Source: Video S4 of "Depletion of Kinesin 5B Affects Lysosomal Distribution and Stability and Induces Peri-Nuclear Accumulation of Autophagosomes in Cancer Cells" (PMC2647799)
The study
The authors deplete KIF5B, a plus-end directed kinesin heavy chain, with siRNA in human cancer cell lines and test what this does to lysosomes, cell survival and autophagy.

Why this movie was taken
It is the control for a matching movie of KIF5B-depleted cells. The cells are MCF-7 human breast carcinoma cells stably expressing LC3 fused to eGFP (green), a reporter of autophagosomes: LC3-eGFP relocates to dots when it associates with them. The cells were treated with a mismatch control siRNA (MM) for 72 h, then given 6 nM concanamycin A, an inhibitor of the lysosomal V-ATPase, and followed by time-lapse fluorescence microscopy. Single panel, one green channel. The printed clock runs from about 15 s to about 40 min 11 s over 160 frames, so about 15 s per frame; the exact moment of drug addition relative to the clock is not stated. No scale bar is given.

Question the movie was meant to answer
In cells with normal KIF5B, does the LC3-eGFP signal change during concanamycin A treatment, and how is it distributed in the cell over time?

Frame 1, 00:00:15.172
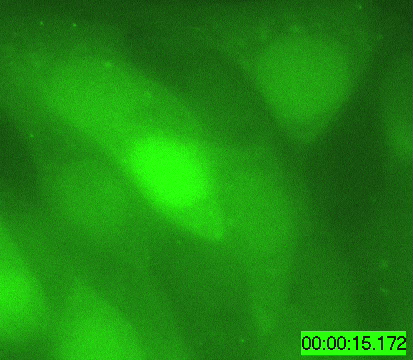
These MCF-7 carcinoma cells hold most of their LC3-eGFP as a soluble pool: the reporter fills each cell as a smooth haze, brightest over rounded central regions that are probably nuclei, where free LC3 is known to accumulate, although cell thickness would add to the widefield signal. Neighbouring cells differ severalfold in brightness, probably reflecting unequal reporter expression rather than unequal autophagy.

In autophagy generally, LC3 is coupled to lipid on forming autophagosomes, turning diffuse signal into dots. Autophagosomes travel on microtubules and fuse with lysosomes, whose acid hydrolases destroy the cargo and the LC3 trapped inside. The V-ATPase supplies that acidity. Concanamycin A blocks it, so LC3-positive vesicles should persist if autophagic flux is running; less acid lumens would also spare eGFP from quenching, so new dots need not mean more autophagosomes are being made. The mismatch siRNA leaves KIF5B in place, so this is how cells with the motor intact respond.

At this moment few autophagosomes are evident. Only sparse, faint dots lie in the cell peripheries and thin areas, and the close-up of the brightest cell shows almost none, though its intense haze could hide weak ones. This is a low-puncta starting state, but not necessarily a pre-drug one.

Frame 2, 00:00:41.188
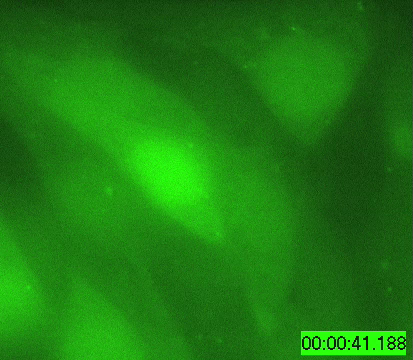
The visible LC3-positive vesicles are almost completely exchanged over these 26 s, yet they do not become more numerous: only about a fifth of the earlier dots have a counterpart in the same place. Autophagosomes are known to mix pauses with motor-driven runs along microtubules, and such runs could carry a vesicle several micrometres in this time. But so complete an exchange, at the same moment as the whole field dims by about 8%, even in the thin, dark areas, suggests that a change in focal plane or illumination has revealed a different set. The dots now seen at the tip of the brightest cell nearest its probable nucleus and in its dim neighbour are therefore not clearly new or newly arrived, and I cannot infer mobility or a net direction from them.

The soluble pool still dominates. The brightest cell's haze is dimmer, but its neighbours have dimmed alike and no dots have been gained to match, so this is not LC3 moving onto membranes. No build-up from V-ATPase block is visible yet.

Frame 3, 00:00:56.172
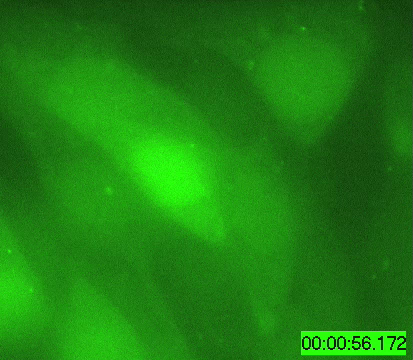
The LC3-positive vesicles seem to fall into two groups, some nearly parked and others mobile. Over 15 s, the dots beside the brightest cell's probable nucleus, in its dim neighbour and in several thin margins hardly move, as if docked or between runs. Near the rounded central region of another cell, a sharp dot has probably moved by about a tenth of that region's width, running past it rather than clearly inward or outward. If that region is a nucleus of ordinary size, this is one to two micrometres, an average speed compatible with a short microtubule run plus a pause, though the motor cannot be identified.

A dot has appeared in the bright cell at the field's edge, and the one at the brightest cell's tip nearest its nucleus is no longer visible. Focus drift or transport explains such swaps as well as formation or fusion does. Puncta remain few, the soluble pool stays dominant, and its haze has not dimmed further in any cell, so V-ATPase block has no visible effect yet.

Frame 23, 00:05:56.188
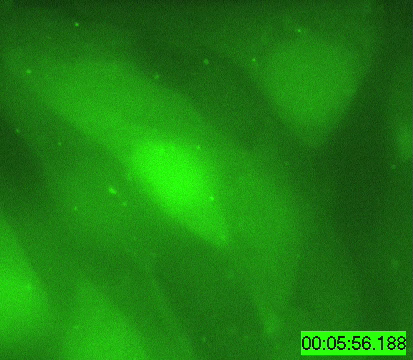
The LC3-positive vesicles are becoming modestly more numerous, the first hint of the build-up expected if V-ATPase block slows their clearance. Dots join the visible set at different times: first in the thin area between the brightest cell and its triangular neighbour, then at the far, tapered end of what appears to be the brightest cell's long body, and later in the dim cell beside the brightest one. Several persist for minutes once visible. That staggered gain favours accumulation, from new autophagosomes or eGFP de-quenched in less acid lumens, over a single focus shift. Focus still contributes, as dots in the bright cell at the field's edge have faded.

The dots beside the brightest cell's probable nucleus and in its dim neighbour keep their places relative to the cells for five minutes, strengthening the case for a parked group. Beside the triangular cell's nucleus, extra dots appeared and then thinned out, so local turnover or movement continues. The vesicles remain scattered, many peripheral, without perinuclear clustering, and the soluble pool barely changes.

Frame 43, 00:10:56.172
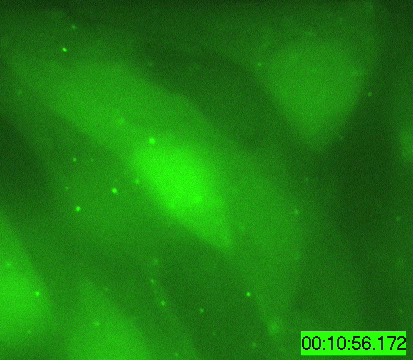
The LC3-positive pool is still building slowly, now with individual vesicles brightening almost in place. At the edge of the brightest cell's central region, a dot emerges from the haze within the first minute, then grows sharper over about four minutes while shifting only slightly outward. A parked dot in the dim neighbour also intensifies, and another joins it midway. Continued LC3 loading onto a forming autophagosome, vesicle fusion, or eGFP de-quenching under V-ATPase block could each do this; focus may add to it.

Vesicles also gather gradually along the thin process below these cells, and one holds beside the elongated cell's lower end. The gain is uneven: dots fade near the triangular cell and in the thin area between cells. The pair beside the brightest cell's probable nucleus is lost midway, so that parking was temporary. The vesicles stay scattered, with no perinuclear clustering, and the soluble pool remains dominant, so accumulation is still modest.

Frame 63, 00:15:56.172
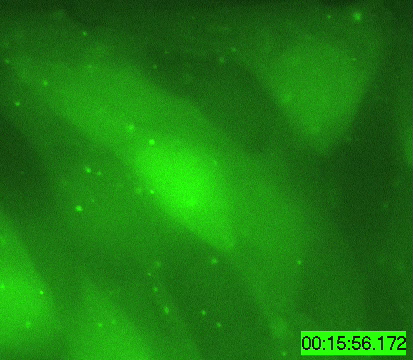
Vesicles that had looked parked are now moving individually, and in opposing directions. In the dim neighbour, the brighter LC3-positive dot next to the brightest cell holds for about a minute, then moves away from that cell, fastest after about 13:30. A fainter dot starts toward it after about 14:00. They sit almost side by side near 15:11, then separate, so this looks like passing without lasting fusion, though identities could have swapped. Each covers roughly a third of the bright central region's width, while a dot below stays put. Stop-and-go transport on microtubules, probably by opposing motors, fits better than drift.

The build-up continues modestly. A new dot persists at the lower edge of the brightest cell's central region from about 12:40, another sharpens just above it, and vesicles increase around that cell's far end and in the cell at the bottom. Losses at the elongated cell's lower end and the triangular cell's margins show uneven retention or focus. The vesicles remain dispersed, and the soluble pool barely changes.

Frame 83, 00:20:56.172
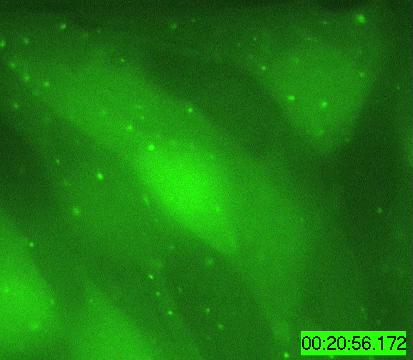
The LC3-positive vesicles continue to build up, with about half as many again visible by the end of these five minutes, most clearly at the brightest cell's far, tapered end and in the triangular cell. New dots collect at that far end after about 18:26 and persist. One also appears at the brightest cell's upper margin around 17:41 and strengthens in place, favouring retention under V-ATPase block, new LC3 recruitment or eGFP de-quenching. In the triangular cell, a blurred spot sharpens and another emerges late over the central region, so refocusing may explain part of this gain; dots in the lower cells fade meanwhile.

Transport remains bidirectional. Beside the brightest cell's probable nucleus, a bright dot shoots outward between 16:26 and 16:41, covering nearly half that nuclear region's width in 15 s. It creeps a little farther, then from about 17:26 works its way back in steps and small reversals until 20:56, while its companion stays put. A fast run out and a halting return fit motor-driven transport, if it is one vesicle; in other cells LC3 vesicles also make such multi-micrometre runs within seconds [PMC8732932]. In the dim neighbour, the pair resolves as one dot from 18:26, so fusion or loss of the fainter vesicle remains possible. The population stays dispersed, including peripherally, and the soluble pool still dominates.

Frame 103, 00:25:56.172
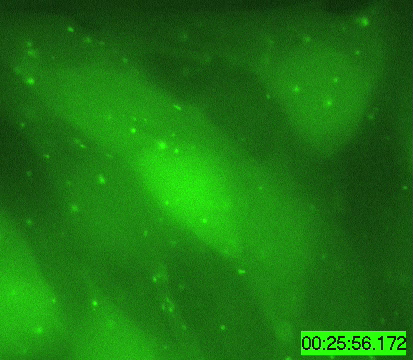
At the brightest cell's far, tapered end, two LC3-positive vesicles come together. One stays almost fixed while the other closes in until about 22:41, backs off by 23:26, then joins it between 24:41 and 24:56. The joined spot is elongated at first and tightens into a single brighter dot by 25:56, with no drop in their combined signal. That back-and-forth is a motile vesicle meeting a parked one rather than drift, and neither has simply left focus. Autophagosomes are known to fuse with endosomes and lysosomes, but tethering or overlap below the resolution limit would look the same.

Retention still grows modestly. A second dot persists beside the one at the edge of the brightest cell's probable nucleus from 22:41, two are visible over that nuclear region by 25:11, and one in the cell at the bottom intensifies in place. Longer-lived vesicles under V-ATPase block, new LC3 recruitment or eGFP de-quenching all fit; some peripheral dots fade.

The vesicle that had strengthened at the upper margin relocates within 45 s, then parks. Another settles just beyond the brightest cell's lower tip by 23:26, so transport persists and vesicles remain dispersed amid a dominant soluble pool.

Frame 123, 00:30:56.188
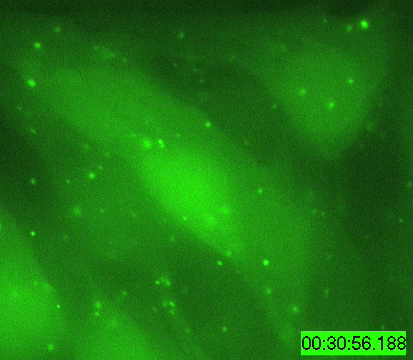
Beside the brightest cell's probable nucleus, an LC3-positive vesicle makes a short run past one neighbour and up to another. It closes on the largest dot by 27:41, lies on its far side by 28:26, then sits beside a third dot from about 29:41. The last two stay resolved, so this is contact or close passing without visible fusion, assuming identities did not swap.

At the far, tapered end, by contrast, vesicles join. The spot that had become single stays single and bright for five minutes, making fusion or stable tethering likelier than chance overlap. Just above it a second pair draws together from about 28:26, overlaps as a curved spot at 29:11, and is one much brighter dot by 29:56.

Parking again ends in abrupt runs. The vesicle below the lower tip jumps to a new site between 29:26 and 29:41 and holds there, and the one on the upper margin runs along the cell's length between 29:56 and 30:26, then stops.

The gain in vesicle number is small in this interval, and sharp dots over the nuclear region are lost or blurred. Vesicles remain dispersed. The soluble pool dims by a few percent in most cells, as bleaching would, and still dominates.

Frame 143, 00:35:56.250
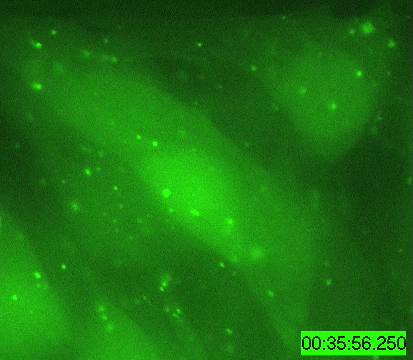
Over the brightest cell's probable nucleus, an LC3-positive structure draws out a tail and appears to divide. It is a round body with a short stub at 31:41; as the body moves away, the tail lengthens until 33:26 while its far end stays fixed, reaching about a quarter of the nuclear region's width. Body and tail are still joined at 34:26; by 34:41 the round body lies apart from an elongated remnant left at the anchored end. Motor pull on the body against an anchored membrane, followed by fission, fits this sequence best. KIF5B-driven tubules are known from autolysosomes in starved cells [PMC6697732], but this motor and compartment are unidentified, and two tethered vesicles pulling apart remain possible.

The large vesicle beside the nuclear region compacts with its neighbour into one spot by about 31:56. It is still there when the round body separates, so it is not that body's source. By 34:56 it has resolved into two smaller dots well apart, so at least part of the compact spot was vesicles in contact rather than fused.

Both bright spots at the far, tapered end become elongated or double from 33:26, so stable tethering there now seems as likely as fusion.

More dots appear in the dim neighbour and the bright edge cell, while others fade. Vesicles stay dispersed amid a dominant soluble pool, as retention continues.

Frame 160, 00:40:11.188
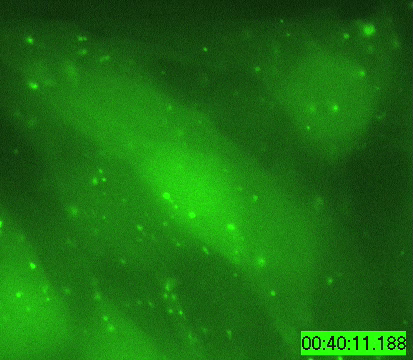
Contact between LC3-positive vesicles again proves reversible. The round body over the brightest cell's probable nucleus approaches the remnant, now rounded, cutting the gap to less than half by about 38:30, then draws back by 39:26. Motor-driven runs explain this reversal better than drift, and the two never visibly merge. In the dim neighbour, one vesicle runs in between 36:41 and 37:56 and parks with two others. The three stay resolved to the end, suggesting docking or tethering rather than completed fusion.

The dots above that nuclear region disappear separately. One blurs and broadens from 38:41 while vesicles nearby stay sharp, so it probably moved out of focus rather than being degraded. New dots persist in the brightest cell's opposite flank and in the triangular cell, while vesicles spread along the thin process below.

Over the 40 minutes, V-ATPase block is accompanied by a substantial gain, at least fivefold in visible LC3-positive dots, built up steadily but unevenly between cells. Most LC3 nevertheless stays in the soluble pool. With KIF5B present, vesicles remain mobile and dispersed to the periphery, though this control alone cannot assign that to KIF5B.

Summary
Autophagosomes carry lipid-coupled LC3, travel on microtubules and normally lose it in acid lysosomes; concanamycin A blocks that acidification. At 00:15 most LC3-eGFP is soluble and few dots are visible. Vesicles become more numerous by 05:56, clearly so by 15:56, and more numerous and often brighter by 30:56 and 40:11. Each five-minute gain is limited, but together they raise the number of visible dots at least fivefold. The steady, staggered gains and local brightening favour real build-up, although focus shifts contribute. Slowed clearance, new autophagosomes and eGFP de-quenching all remain possible. LC3 coupling to single endolysosomal membranes is less likely, since V-ATPase inhibitors, concanamycin A included, block it in other cells [PMC9082624].

The vesicles stay motile. They park, run and reverse: two probably pass in opposite directions in the dim neighbour (about 13:30–15:56), and another shoots out beside the brightest cell's probable nucleus within 15 s (16:26–16:41) and returns haltingly by 20:56. Some join for minutes, others meet and separate again, and one structure draws out a tail and appears to divide (31:41–34:41). The soluble haze dims by roughly a tenth to a sixth in all cells and in thin areas, mostly as bleaching would, but remains dominant.

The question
Yes, the LC3-eGFP signal changes: sparse dots at 00:15 and 05:56 become many by 15:56, 30:56 and 40:11, in several cells. They stay dispersed through the cytoplasm, lying beside and over probable nuclei, at the brightest cell's far, tapered end, in the triangular cell's outer corner and along the thin process. Small local groups form, but no dominant perinuclear cluster does. In the matching movie of KIF5B-depleted cells, dots also multiply, but a bright cluster beside the nucleus is established within about five minutes and grows.

The movie answers the descriptive question clearly for this field. It only partly answers why: drug timing, a no-drug control and a lysosome marker are absent. The contrast with the depleted cells supports a role for KIF5B in dispersal, but it rests on one field each, and the dots are not all shown to be autophagosomes.

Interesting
1. The structure over the brightest cell's probable nucleus draws out a tail whose end stays fixed, then separates between 34:26 and 34:41. This could be motor-driven tubulation and fission; confidence is moderate, since two tethered vesicles pulling apart fit too. Fast confocal imaging with LAMP1 and a membrane marker, with and without KIF5B, would test it.

2. Vesicles often meet without lasting merger: a compact spot beside that nucleus resolves into two (34:56), the round body approaches the remnant and draws back (about 38:30–39:26), and three dots in the dim neighbour stay resolved to the end. Pairs at the far, tapered end did join, so tethering may only outpace fusion under V-ATPase block. Reversible contact is moderately certain, impaired fusion is a guess. Content-mixing assays and super-resolution imaging, with and without drug, would decide.

3. The brightest cell's probable nuclear haze loses about 15% after the first, saturated minute, against about 10% in its cytoplasm. Nuclear LC3 is reported to move to the cytoplasm in starvation, so export could feed the new dots. But EGFP-LC3 crosses the nuclear envelope slowly and largely keeps its nuclear enrichment when autophagy is induced [PMC2843706], so bleaching and focus are likelier. Confidence in export is low. A nuclear marker, z-stacks and untreated cells would test it.

